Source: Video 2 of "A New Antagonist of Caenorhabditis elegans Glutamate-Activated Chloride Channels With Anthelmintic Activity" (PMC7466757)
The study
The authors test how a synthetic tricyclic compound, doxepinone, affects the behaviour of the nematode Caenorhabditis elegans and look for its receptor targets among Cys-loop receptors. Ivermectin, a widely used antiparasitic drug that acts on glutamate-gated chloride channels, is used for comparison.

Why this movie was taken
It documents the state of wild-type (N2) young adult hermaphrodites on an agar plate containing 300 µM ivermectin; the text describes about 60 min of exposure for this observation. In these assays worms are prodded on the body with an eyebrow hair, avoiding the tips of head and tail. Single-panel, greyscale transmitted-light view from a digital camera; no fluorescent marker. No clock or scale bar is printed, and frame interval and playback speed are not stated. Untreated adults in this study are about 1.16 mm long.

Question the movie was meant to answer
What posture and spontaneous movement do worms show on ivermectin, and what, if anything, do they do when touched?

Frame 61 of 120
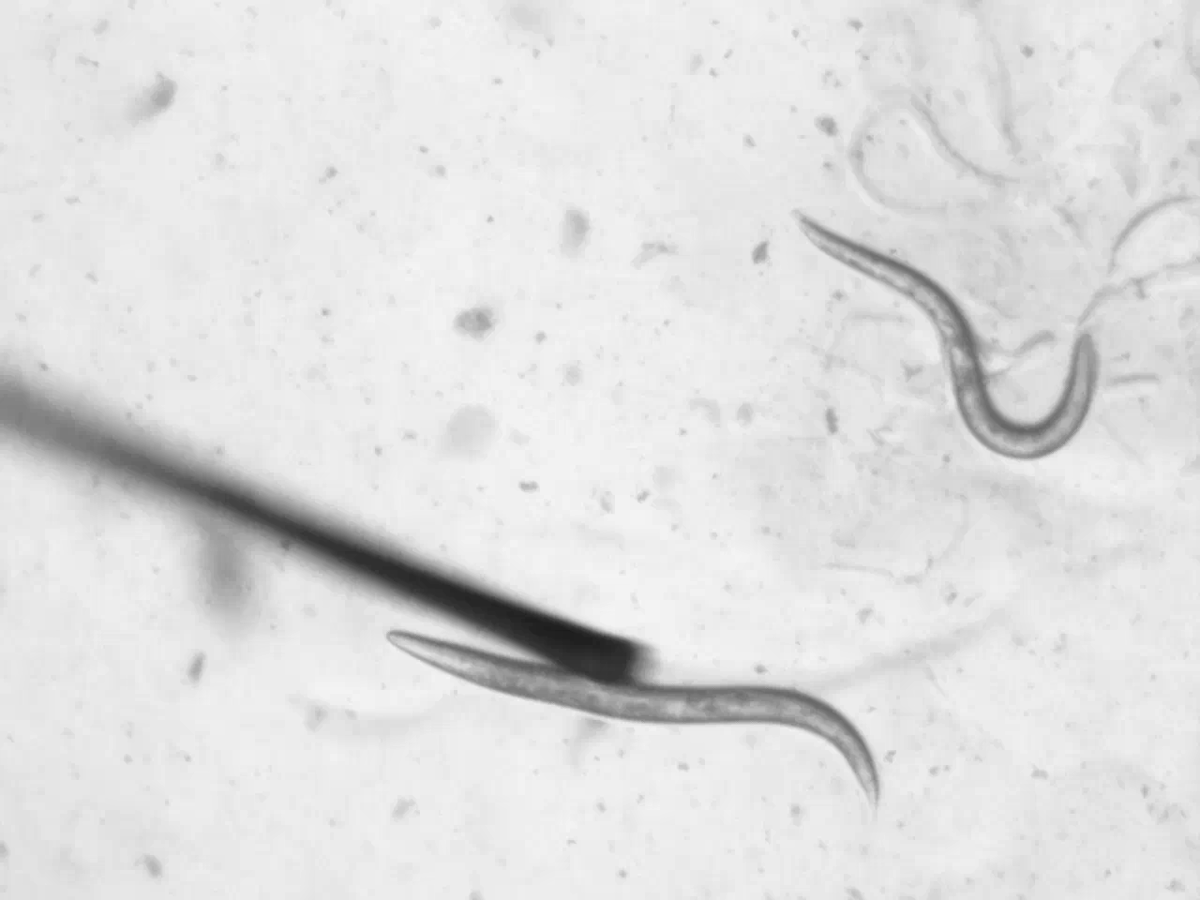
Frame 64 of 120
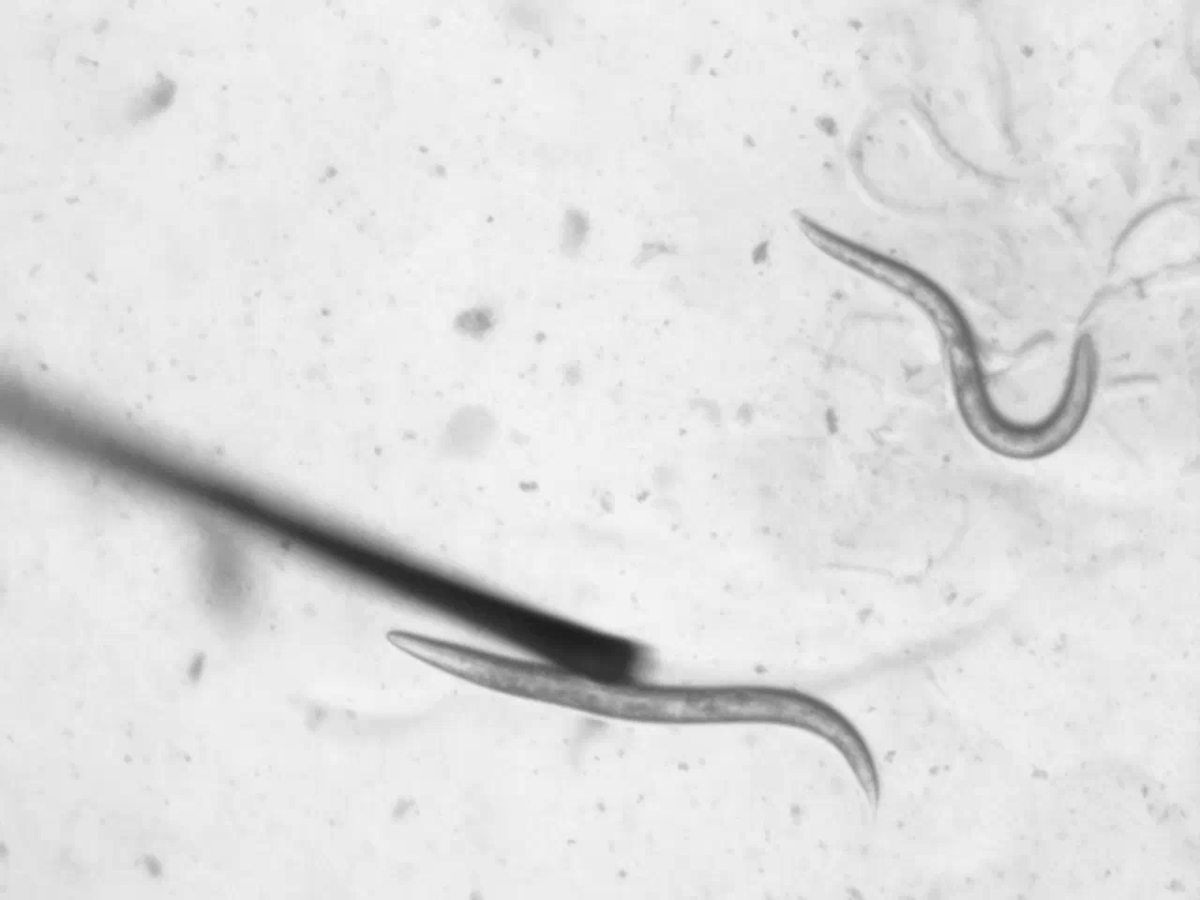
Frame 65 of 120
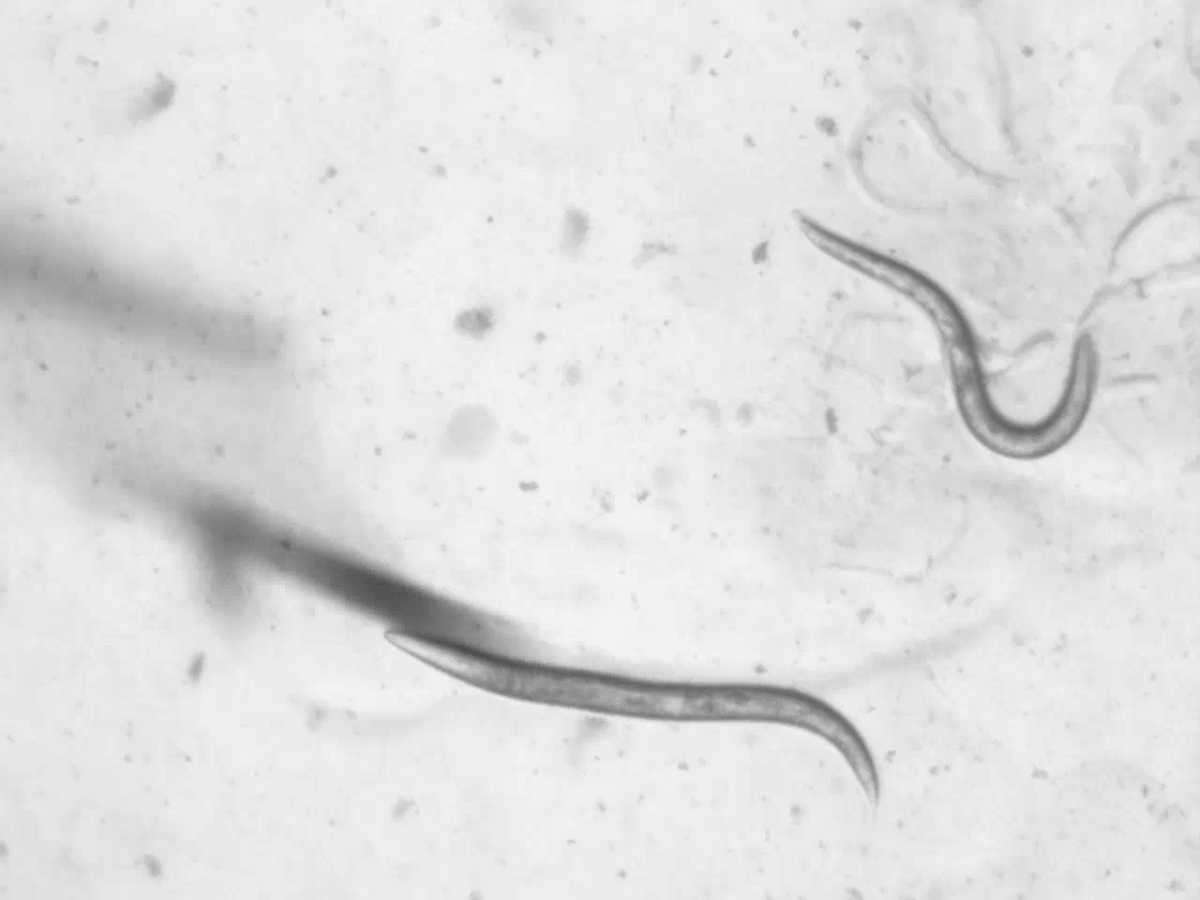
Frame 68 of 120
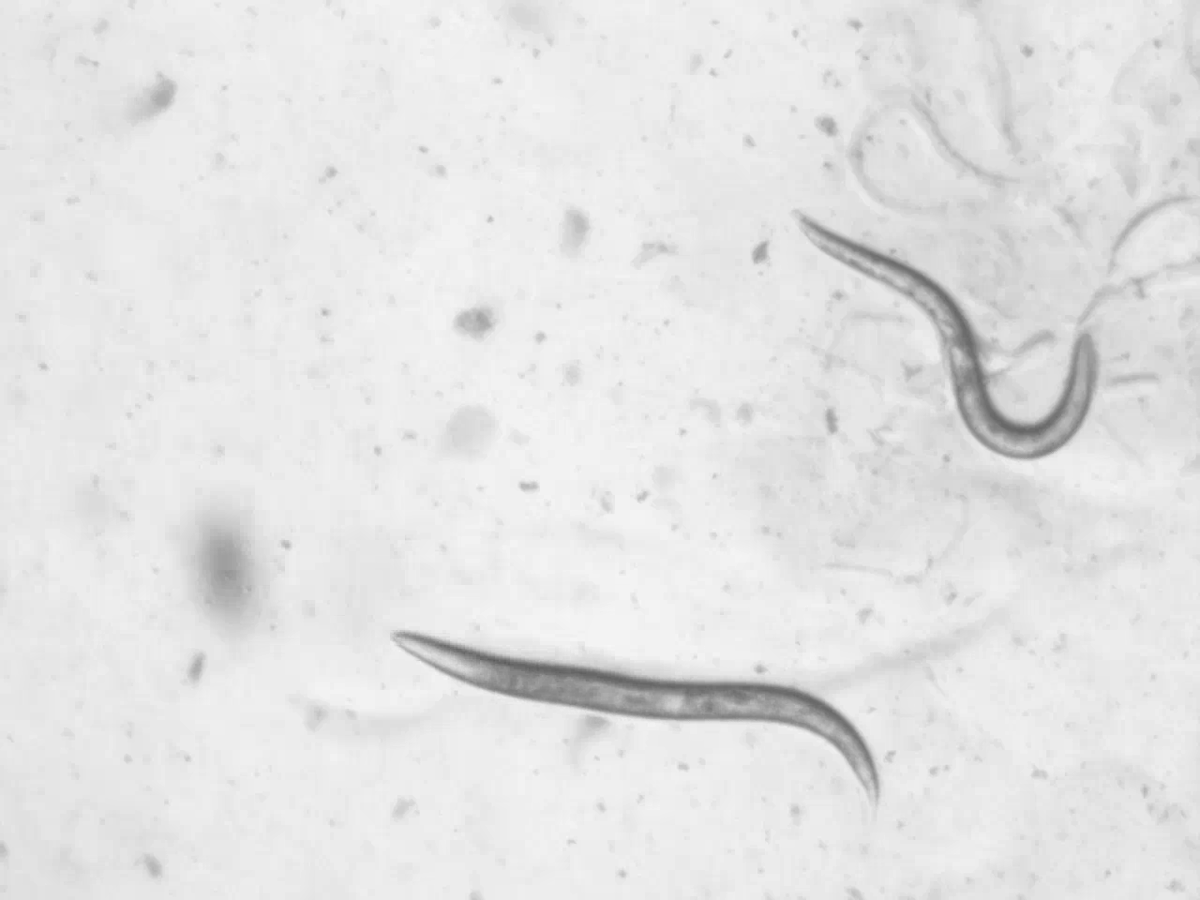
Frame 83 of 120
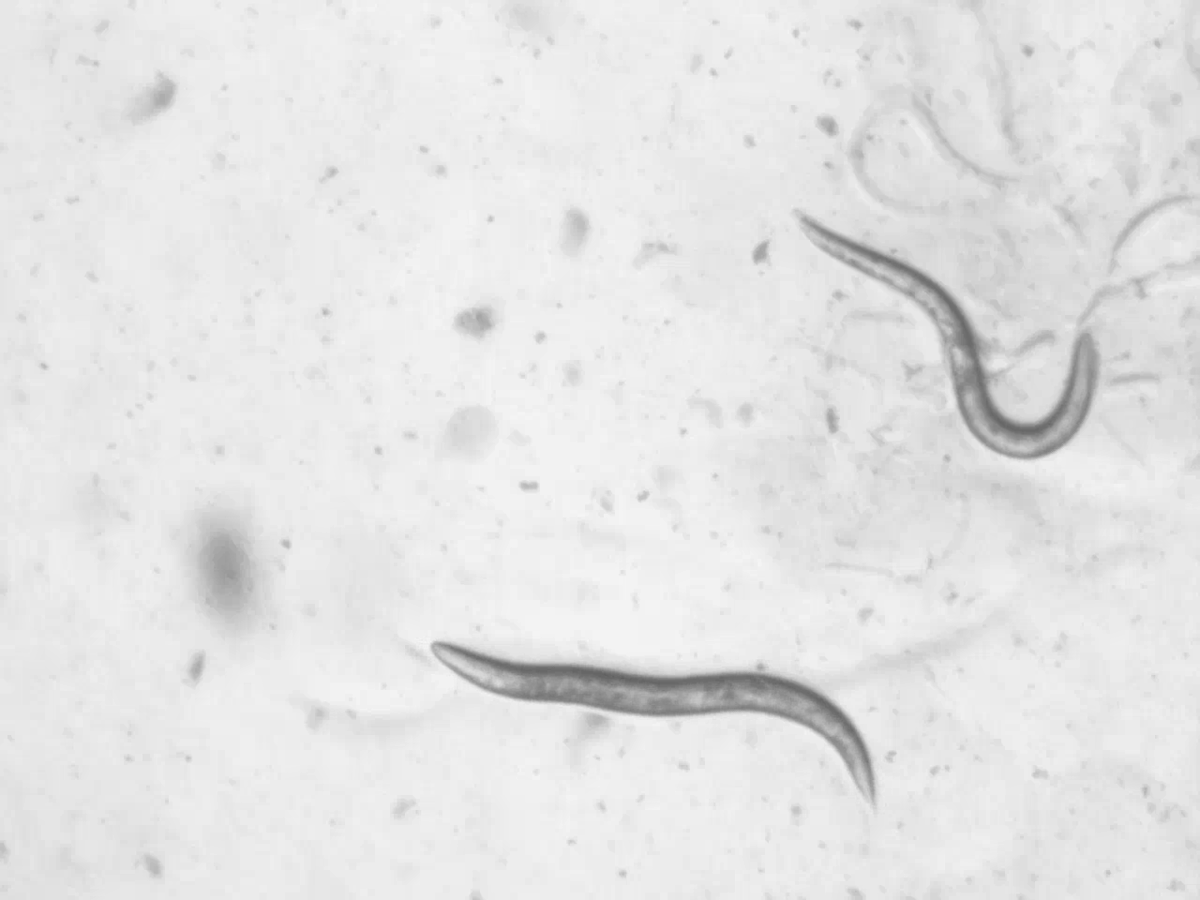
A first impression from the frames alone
A worm that cannot crawl still shortens quickly along its whole body after prodding. Seen: with no hair on it, the probable head draws back markedly, ending behind its pre-touch position, while the tail does not extend to compensate. Both halves shorten (earlier notes estimate about 8% after release, to about 10% below pre-touch length), and no bend travels. Established: crawling needs alternating contraction and relaxation of opposite sides, whereas simultaneous contraction of both sides shortens the worm. Inference: some excitation reaches muscle while alternation is lost. Shortening past the pre-touch length is hard to explain by recoil from dragging. Ivermectin might impair cross-inhibition as well as silencing neurons, but the movie cannot test that. One worm, one episode.

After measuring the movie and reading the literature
Drug-stilled worm shortens after prodding
One worm immobilised by ivermectin shortened by about a tenth just after being stroked with a hair and then slowly lengthened again, which is the contraction response the authors themselves report for this movie.

What could not be tested comes first. There is no untreated worm, no killed worm, no second touched ivermectin worm, no muscle signal and no clock. The claim is about one worm.

In that worm, 1 of 1, the shortening is real. Its midline is steady at 554 pixels before contact, 538 as the hair leaves, and 499 a few distinct images later, ten per cent below rest. The head ends about 25 pixels behind its starting place and the tail also draws slightly inward. Landmarks show front and back halves each losing 7-8%, although one of eight segments does not shorten. The worm then lengthens to 531. The untouched neighbour changes by about one per cent, with the brightness step, and the plate drifts less than half a pixel. Many frames are duplicates, so 'quickly' has no value in seconds.

Recoil contributes: the stroke dragged the head forward, and a flattened bend partly comes back. It does not easily give a fall ten per cent below rest followed by recovery. In the doxepinone movie the head-to-tail distance is unchanged under the hair and after its removal, then falls from about 526 to 500 pixels. Published tetramisole-paralysed worms do not shorten when touched. Active contraction is the best inference.

One measurement goes against a general 'whole-body' rule. In the doxepinone worm the tail half shortens about 9% and the head half about 2%. Overall shortening repeats in 1 of 1 other movie; the even spread does not.

The proposed cause, loss of alternation through failed cross-inhibition, is untested. Untreated wild-type worms shorten to 94-95% after harsh touch and GABA-defective mutants to 90-92%. Ivermectin blocks the muscle GABA receptor in culture but also the excitatory levamisole receptor. Ten per cent in one worm cannot choose between these.

The paper already states the result: its text and movie legend say ivermectin worms are immobile but contract body muscle when prodded, and its Methods call this stationary paralysis. Its six figures show no contraction length. The same laboratory described prod-responsive stationary worms on ivermectin in 2014. What remains new is a size and a partial recovery for one animal. The result is ordinary and already reported. Comparing timed length traces from untreated, ivermectin-treated and GABA-receptor mutant worms after the same stroke would test the mechanism.

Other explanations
1. Elastic recoil from dragging as the whole cause, about 7%; it very likely contributes. For: head pulled about 13 px forward and tail drawn along the body during the stroke; pre-touch bend partly returns. Against: length passes rest by about 10% and slowly recovers; S1 contracts after a delay with its tips nearly unmoved under the hair. The direct test, a killed worm, is missing.
2. Segmentation, exposure, tilt or drift artefact, about 3%. For: brightness steps, duplicated frames, debris on the outline, and in S1 the projected area falls while mean width does not rise. Against: three thresholds, internal landmarks, stable neighbour, sub-pixel drift.
Mechanisms within active contraction, both untested:
3. Ordinary wild-type shrink to a strong touch, with the following escape crawl removed by the drug, about 60%. For: seen in untreated wild type. Against: the touch here is described as gentle, and the size is larger.
4. Loss of GABA cross-inhibition sets the form of the response, about 15%. For: ivermectin blocks muscle GABA receptors in culture; 10% resembles GABA mutants. Against: one worm, no control; ivermectin also blocks the excitatory levamisole receptor.

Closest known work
Nearest: PMC7466757 (source, opened): same movie, same response in words. What is left as new is only the size (about 10%) and partial recovery in one worm.
PMC3990606 (opened): same laboratory; on 0.3 mM ivermectin worms are stationary at 2 h but still respond to prodding; ivermectin inhibits muscle GABA and levamisole receptors. No length trace.
PMC7986531 (opened): harsh touch shortens untreated wild type to 94-95%, back to 98-99% at 2 s, and GABA-defective mutants to 90-92% with slower recovery; tetramisole-paralysed worms do not shorten. No ivermectin; touch to head or tail.
PMC3930498 (opened at passages): 'rubberband' sup-9 mutants contract and relax along the whole body without backing. Same outward behaviour, different cause.
PMC13110406 (opened at passages): light arouses ivermectin-paralysed worms to twitch and swim. Different stimulus.

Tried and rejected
Corrections to my first draft: neighbour length at threshold 30 is 525-527 px (I had quoted the threshold-20 values); the threshold range at frame 75 is -9.6 to -10.4%; S1 shortening is 6.2-6.6%, not just 6.6%.
Edge tracing under the hair failed because hair and debris merged with the outline. The first S1 measurement clipped the head and was redone; S1 frame 101 there is contaminated by the hair. S1 chord values after frame 133 are ignored because the tail-tip window changes. Landmark matches to pre-touch S2 frames score only about 0.3-0.8, so the halves are quoted from frame 68 on. S1 landmark matches weaken from frame 133 (down to 0.55, later 0.33), so its halves are quoted at frame 121 (0.87-0.93). Width gain is not relied on. Seven searches found no published length trace of prodded ivermectin worms; a limited search.

